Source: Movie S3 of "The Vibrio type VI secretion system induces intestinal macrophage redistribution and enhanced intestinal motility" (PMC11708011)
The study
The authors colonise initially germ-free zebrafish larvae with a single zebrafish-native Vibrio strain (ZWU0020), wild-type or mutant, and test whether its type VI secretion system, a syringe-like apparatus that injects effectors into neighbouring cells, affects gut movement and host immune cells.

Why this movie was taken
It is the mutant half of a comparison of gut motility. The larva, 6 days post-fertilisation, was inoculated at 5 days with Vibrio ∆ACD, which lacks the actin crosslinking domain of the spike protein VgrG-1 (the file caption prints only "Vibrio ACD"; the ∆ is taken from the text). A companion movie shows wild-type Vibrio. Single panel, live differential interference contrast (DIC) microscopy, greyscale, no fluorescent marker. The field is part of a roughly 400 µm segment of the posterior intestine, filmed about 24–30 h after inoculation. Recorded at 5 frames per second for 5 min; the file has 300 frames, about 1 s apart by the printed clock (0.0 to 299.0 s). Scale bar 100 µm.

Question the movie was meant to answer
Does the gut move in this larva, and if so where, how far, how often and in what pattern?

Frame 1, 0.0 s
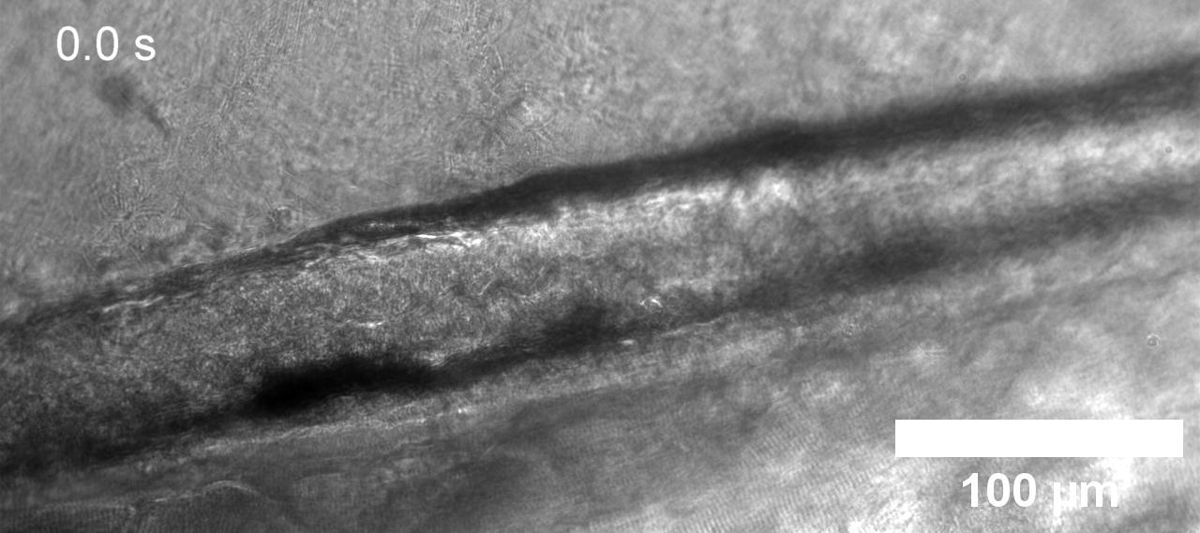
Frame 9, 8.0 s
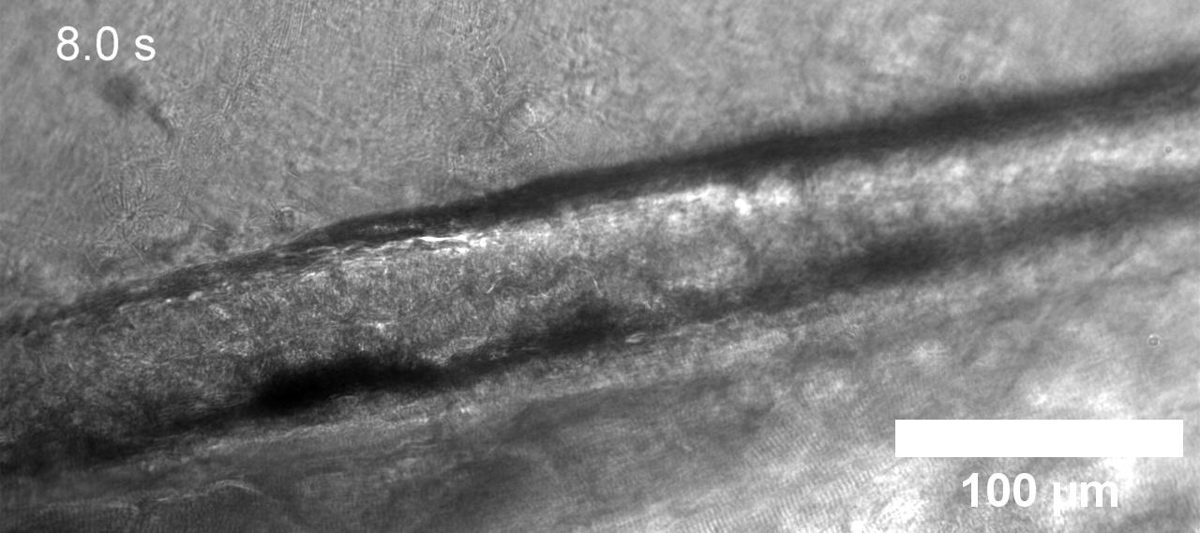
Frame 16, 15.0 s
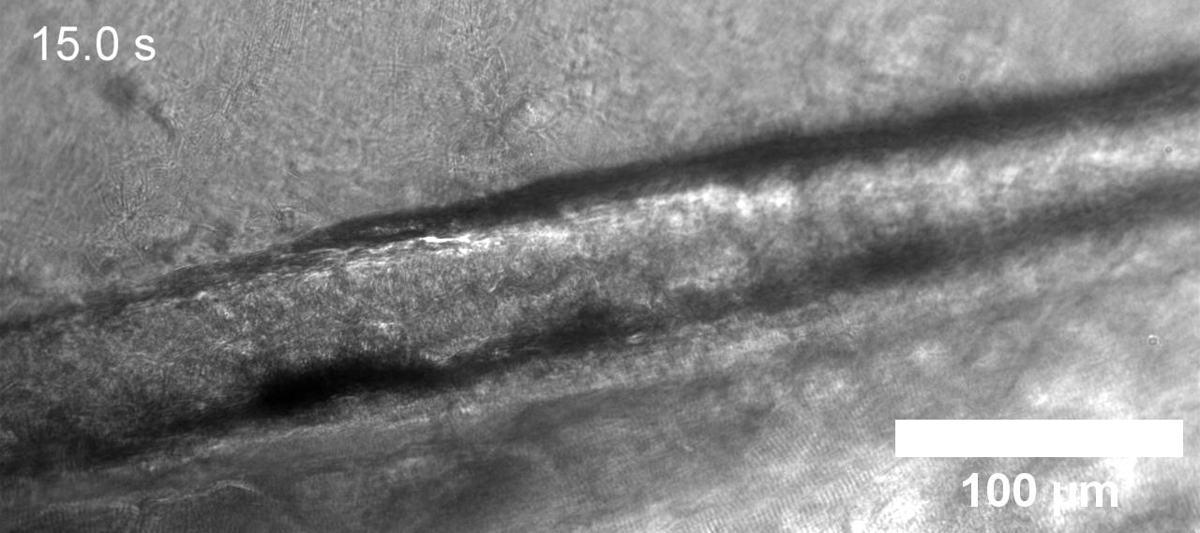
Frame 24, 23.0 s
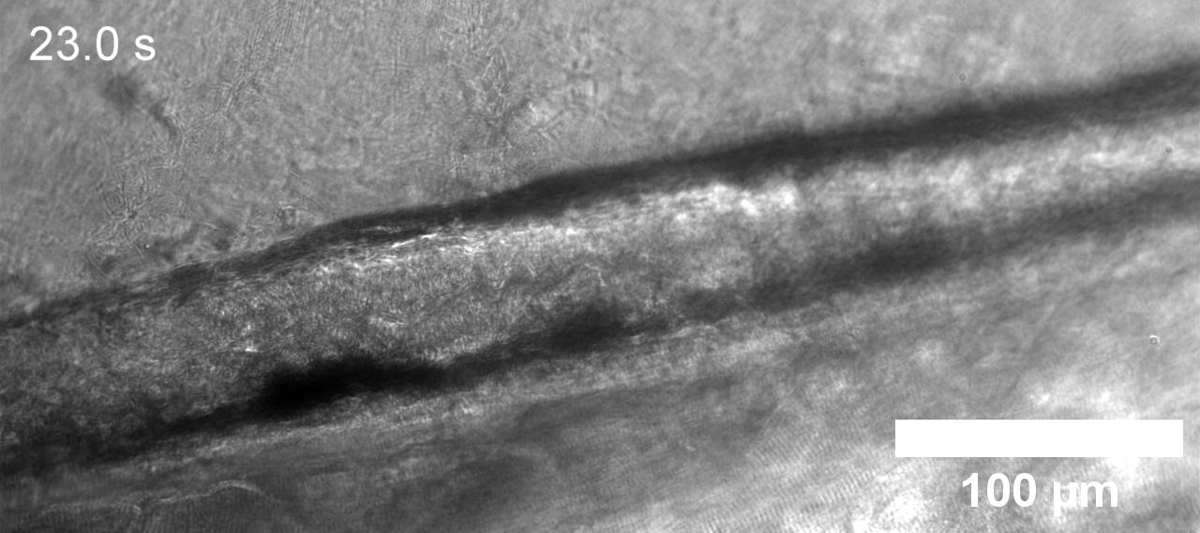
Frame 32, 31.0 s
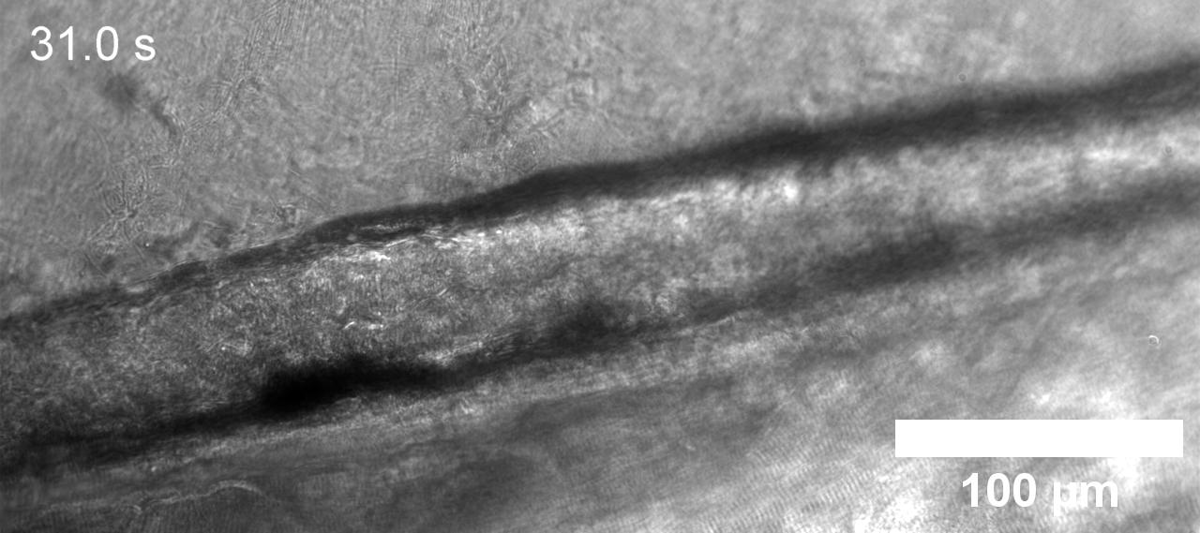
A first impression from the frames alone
The tube widens late, during the return slide, which does not fit simple longitudinal shortening fattening the gut. The notes favour longitudinal muscle shortening because the gut slides and widens together, but the order within the first wave is awkward for that. Tissue beside the patch slides outward at about 20-23 s and has reversed by 23-26 s, yet the tube there is widest near 26 s. The far part slides outward at 23-26 s but is widest near 29 s, during its return. For a wave of roughly constant shape, tissue moving in the direction of travel is locally shortened and tissue moving back is locally stretched. The widest moment therefore seems to fall in the stretched or re-lengthening phase. That would fit travelling relaxation of circular muscle, or contents pushed in from outside the field, following a lengthwise shortening. If so, the two muscle layers act in sequence. This is inferred from one wave with 1 s sampling.

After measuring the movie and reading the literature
Fish gut widens late, while sliding back
In all nine gut waves filmed in one fish larva carrying the mutant Vibrio, the tube slides forward first and is typically widest about three to five seconds after its furthest forward point, while it slides back; why is not known.

First, what could not be tested. The films show no lumen boundary, pressure or muscle activity, so the cause of the widening is open. There is one delta-ACD larva and one wild-type larva, and I did not compute strain in the wild-type film.

The reader suspected from one wave that the gut is widest too late for simple shortening to explain. In this larva the timing holds in all nine waves. Tissue slides right, stops and slides back, and the tube is widest during the return: medians of 3-5 s after peak displacement and 5.5-8 s after fastest forward motion, with tissue moving backward in 9, 9, 9 and 8 of 9 waves at four positions. At 200-340 um, greatest shortening comes 6-9 s before greatest width, and the wall is re-lengthening at that moment in 30 of 36 readings. The widening is 2-4 um on about 60 um.

It is unlikely to be optical. Tissue on both sides of the gut is pushed outward with the same delay, the upper wall alone gives the same order, and a synthetic film with known delay returns that delay. The authors' own arrows point backward at 7-9 of 9 width peaks left of 270 um.

Several results narrow the claim. The widening begins with the forward slide and is 52-79% complete at peak displacement; the authors' arrows give mixed signs in the right part of the field, 1-8 of 9. With another peak definition a few single waves show no lag, and at 110-150 um one strain estimate is still negative at the widest moment in 7 of 9 waves. So 're-lengthening' is supported, 'stretched beyond rest' is not.

The lag is absent in the only other fish. In the wild-type film the tube is widest 0.5-1.8 s after fastest forward motion, before peak displacement, and moving backward in just 4 of 29 readings (surrounding tissue agrees). This shows the method does not manufacture a lag; it does not show that the bacterial domain causes the difference.

My reading is shortening followed by a travelling distension. Filling from the neighbouring segment is favoured over circular relaxation, by inference only. Sequential action of two muscle layers is compatible but not shown.

The paper gives velocity amplitude and frequency; I found no width-to-length phase in the passages read, the supplement, or Figs 1 and 4. Shortening ahead of circular events, and travelling distension, are described in the review PMC5900429, and the layer order in mouse in PMC10703907. What remains new is a measured lag in one fish larva: a new case of a known kind.

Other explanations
1. Simple shortening fattening the gut. For: widening starts with the forward slide and is 52-79% complete at peak displacement; Movie S1 widens during the forward slide. Against: width peaks 6-9 s after greatest shortening and during re-lengthening in 30 of 36 readings. As the whole account 0.05; as a contributor likely.
2. Active travelling relaxation of circular muscle. For: width keeps rising as length recovers; PMC5900429 notes elasticity can draw tissue toward a relaxing site. Against: no test here separates it from filling. 0.2.
3. Focal tilt, axial rotation or tracking drift. For: inner correlation falls to about 0.55 and luminal sharpness falls with width. Against: surrounding tissue, wall-only tracking and the synthetic film agree, as do the authors' arrows left of 270 um but not clearly to the right. 0.05.
4. Bacterial strain sets the timing. For: the two films differ. Against or missing: one fish each, different focal plane and segment, poor wild-type correlations (5th percentile 0.48). Cannot tell.

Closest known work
NEAREST, OPENED: PMC5900429, review of diameter and length maps. It describes lengthwise shortening ahead of circular constriction, diameter and length 180 degrees out of phase before a peristaltic contraction and in phase during it, and distension by displaced contents ahead of the constriction. Same: shortening leads and distension travels. Differs: the examples are larger gut preparations, with a constriction that I did not see in Movie S3.
PMC10703907 (opened): mouse small intestine, longitudinal contraction peaks ahead of circular contraction while aboral diameter still increases; has pressure data.
PMC8821699 (opened): circular-muscle calcium waves in larval zebrafish gut; no diameter-to-length phase in the passages seen.
Abstract or listing only, not opened: PMC8786162 (oesophageal distension then contraction), PMC5319669 (chick embryo gut kinematics), PMC13248669 (larval zebrafish motility and E. coli). An earlier description in these or in paywalled work is not excluded.
WHAT IS LEFT AS NEW: only the measured lag in one larval zebrafish, and its absence in one other.

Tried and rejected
First template-matching run gave no output (replaced by FFT version). Global strain-to-width correlation was unstable in the left 120 um, so strain is claimed for 200-340 um only. Reference-frame tracking agrees in sequence but has outliers in waves 2-5. Wild-type film left of 190 um not interpreted (noisy width; lag sign varies there); two wild-type outlier waves at 310-390 um (12 and -5 s) were kept in the medians. Authors' arrows right of about 280 um give mixed signs. Not run: strain in Movie S1, velocimetry arrows of Movie S2. Which end faces the vent was not established, so waves are called left-to-right only.

